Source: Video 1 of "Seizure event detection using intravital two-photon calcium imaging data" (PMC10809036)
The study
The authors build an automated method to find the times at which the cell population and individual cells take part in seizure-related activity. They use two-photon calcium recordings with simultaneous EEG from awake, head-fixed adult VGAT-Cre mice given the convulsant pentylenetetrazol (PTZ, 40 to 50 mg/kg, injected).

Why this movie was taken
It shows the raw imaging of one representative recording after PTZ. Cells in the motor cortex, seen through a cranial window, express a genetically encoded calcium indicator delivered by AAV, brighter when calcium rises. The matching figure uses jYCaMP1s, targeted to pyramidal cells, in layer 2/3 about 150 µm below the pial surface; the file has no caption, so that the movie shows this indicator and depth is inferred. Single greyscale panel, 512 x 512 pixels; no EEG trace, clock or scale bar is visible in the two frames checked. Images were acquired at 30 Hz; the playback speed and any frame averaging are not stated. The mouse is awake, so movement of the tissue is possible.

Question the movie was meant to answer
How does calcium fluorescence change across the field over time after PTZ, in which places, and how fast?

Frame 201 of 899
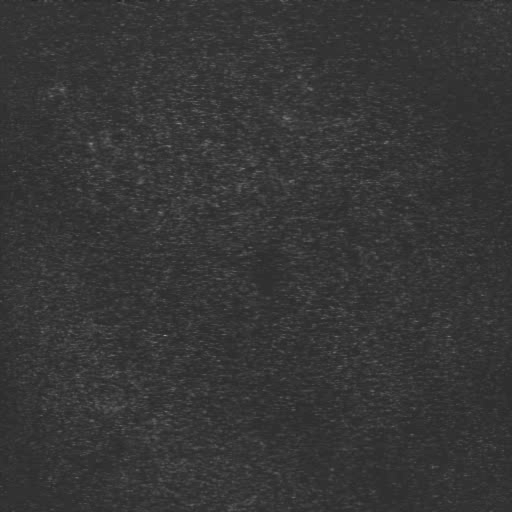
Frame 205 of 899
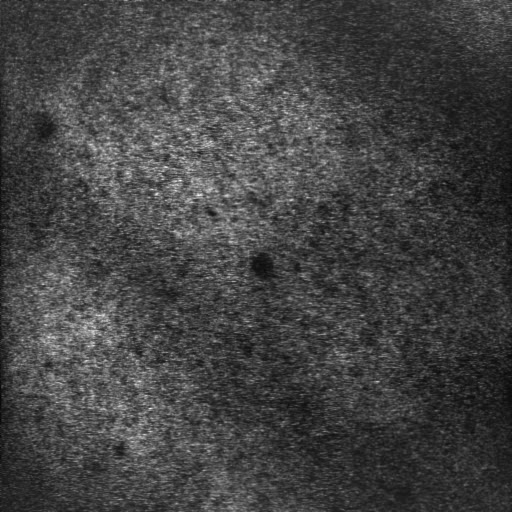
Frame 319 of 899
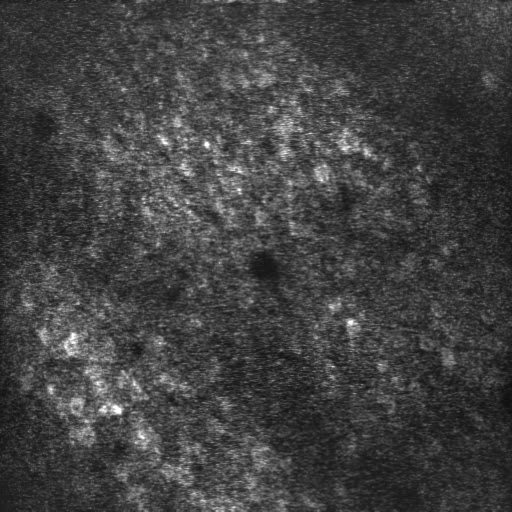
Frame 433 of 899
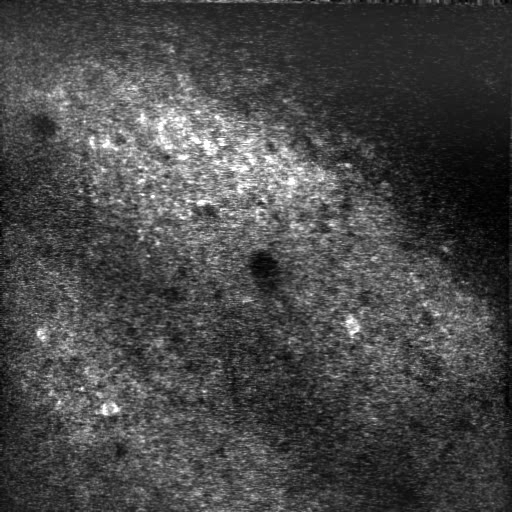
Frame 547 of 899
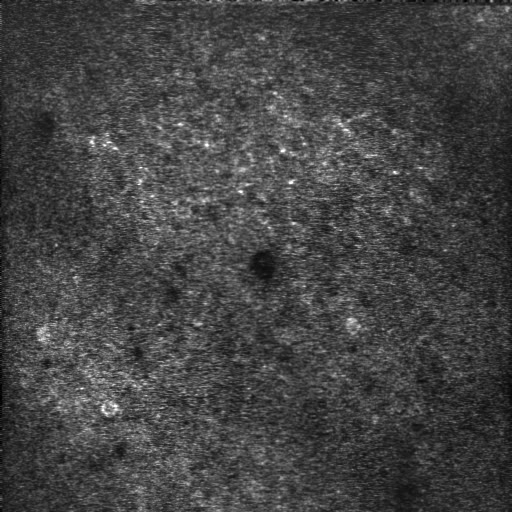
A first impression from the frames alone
A slow, straight calcium front crosses the cortex just after the seizure-like signal collapses. Seen: field-wide fluorescence falls between 389 and 401. A sharp slanted front then enters from the cluster's corner (frame 411), passes the central gap (433, 437) and has left by about 454, with a crest well above the seizure level. Known: spreading depolarisation gives a travelling front of very high calcium, and it has been reported to end brief PTZ seizures in awake rats (PMC13607438). Inference: this is a terminal spreading depolarisation inside a recording described only as seizure activity. A detector of seizure events could score the wave and its long plateau as ictal recruitment. A slow ictal wavefront is the main rival.

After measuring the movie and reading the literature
Known slow calcium wave follows mouse seizure
In one recording, a slow and nearly straight wave of bright calcium signal crosses a patch of mouse motor cortex at about 0.08 mm per second just after a drug-induced seizure stops, and the paper that published the movie already names, plots and detects it as a 'terminal spreading wave'.

The movie follows motor-cortex calcium signals through one PTZ seizure: brief flashes, a sustained bright period from about frame 220, a fall, then a second event. That second event is real. The field dims nearly to its pre-seizure level by frame 401; a slanted bright band then enters at lower left and leaves at upper right by about frame 450.

Arrival times form an almost perfect plane in 861 of 866 blocks. With the supplement's 450 um field and 4x playback and an assumed 30 fps file, speed is 78 um/s, or 4.7 mm/min, unchanged by row correction or choice of threshold. The same fit gives 476 um/s for seizure invasion, and four other windows contain no comparable wave. Apparent speed falls along the path and the front turns slightly.

One part of the observation must be narrowed. Raw brightness at the crest exceeds the seizure peak in 638 of 657 blocks, but after the local surround is subtracted only 31 of 348 cell-like spots do so. The excess is diffuse, and the paper's population trace also peaks lower in the wave than in the seizure. Part of the blackness ahead of the front is a row-linked artefact.

Spreading depolarisation is the best explanation, at about 0.85, but its decisive test is missing: no DC potential or potassium was recorded, and EEG was high-passed at 0.5 Hz. In its favour, Fig. 1b of this recording shows EEG going flat before the second rise and staying flat, the speed lies within the quoted 3-9 mm/min, and PTZ seizures in rats culminate in it electrically. A slow ictal front fits this poorly. Cause is untested; collapse precedes the front here, so the movie does not show that the wave ended the seizure.

The idea of a hidden event is wrong. The paper names the 'terminal spreading wave' in its abstract, says this video ends after it, labels it in Fig. 1c, separates it from the seizure in its algorithm (Fig. 2a), tests its detection in Fig. 4, models another example at 68 um/s in Fig. 5 and mentions purported cortical spreading depolarisation. The warning about scoring it as ictal recruitment does not apply to this method as designed.

One small lead remains: the plateau's end does not follow arrival order (r = -0.16, 555 blocks, one recording). Overall, a real event already reported by its source.

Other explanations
1. Slow ictal wavefront (about 0.07). For: ictal fronts travel; raw EEG not available to align. Against: EEG flat in Fig. 1b before and through the second rise; invasion in the same field 476 um/s; weak fast fluctuation in the plateau. 
2. Non-SD calcium wave, for example in neuropil or glia (about 0.07). For: depolarisation unmeasured; the excess over seizure is in surround signal, not cell-specific (31 of 348 spots). Against: the paper's indicator is expressed in neurons; cells in Fig. 1c rise in sequence after neuropil correction; electrical silence surrounds it. 
3. Movement, focus or display artefact (about 0.01). Against: shift at most 0.3 px, vessel landmarks in place, row correction leaves speed at 79 um/s. A row-linked artefact explains much of the blackness ahead of the front, not the front. Axial focus change was not measured directly.

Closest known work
Nearest: PMC10809036 (opened; source): same event and recording, named and plotted. Left as new: only this video's own speed (78 um/s; the paper quotes 68 um/s for the Fig. 5 example) and small details (apparent slowing, row artefact, plateau-end order). PMC13607438 (opened, passages): PTZ seizures in freely behaving rats always induced SD within 20-40 s and most brief seizures culminated in SD; same drug and timing, but rat electrophysiology without calcium imaging. PMC8044138 (opened, passages): focal cortical seizures in mice culminate in SD, which suppresses the seizure; other convulsants. PMC7566700 (opened, keyword passages): two-photon imaging after seizures in awake mice; no relevant spreading-wave passage returned. PMC10445687, PMC13360997 (not opened, search openings only): seizure-linked SD in other models.

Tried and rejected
Crest well above seizure level in cells: rejected after surround subtraction, 31 of 348 spots; raw excess (266 of 348) is diffuse. Blackness ahead of the wave as calcium loss: largely row-linked, not used. Whole-field mean as evidence for a high crest: only 73.0 versus 71.4. Perfectly straight, steady front: bands show slowing and turning. Directed spread of pre-ictal spikes: none resolvable with every second frame kept. Motion check first failed on a frame index and was rerun.

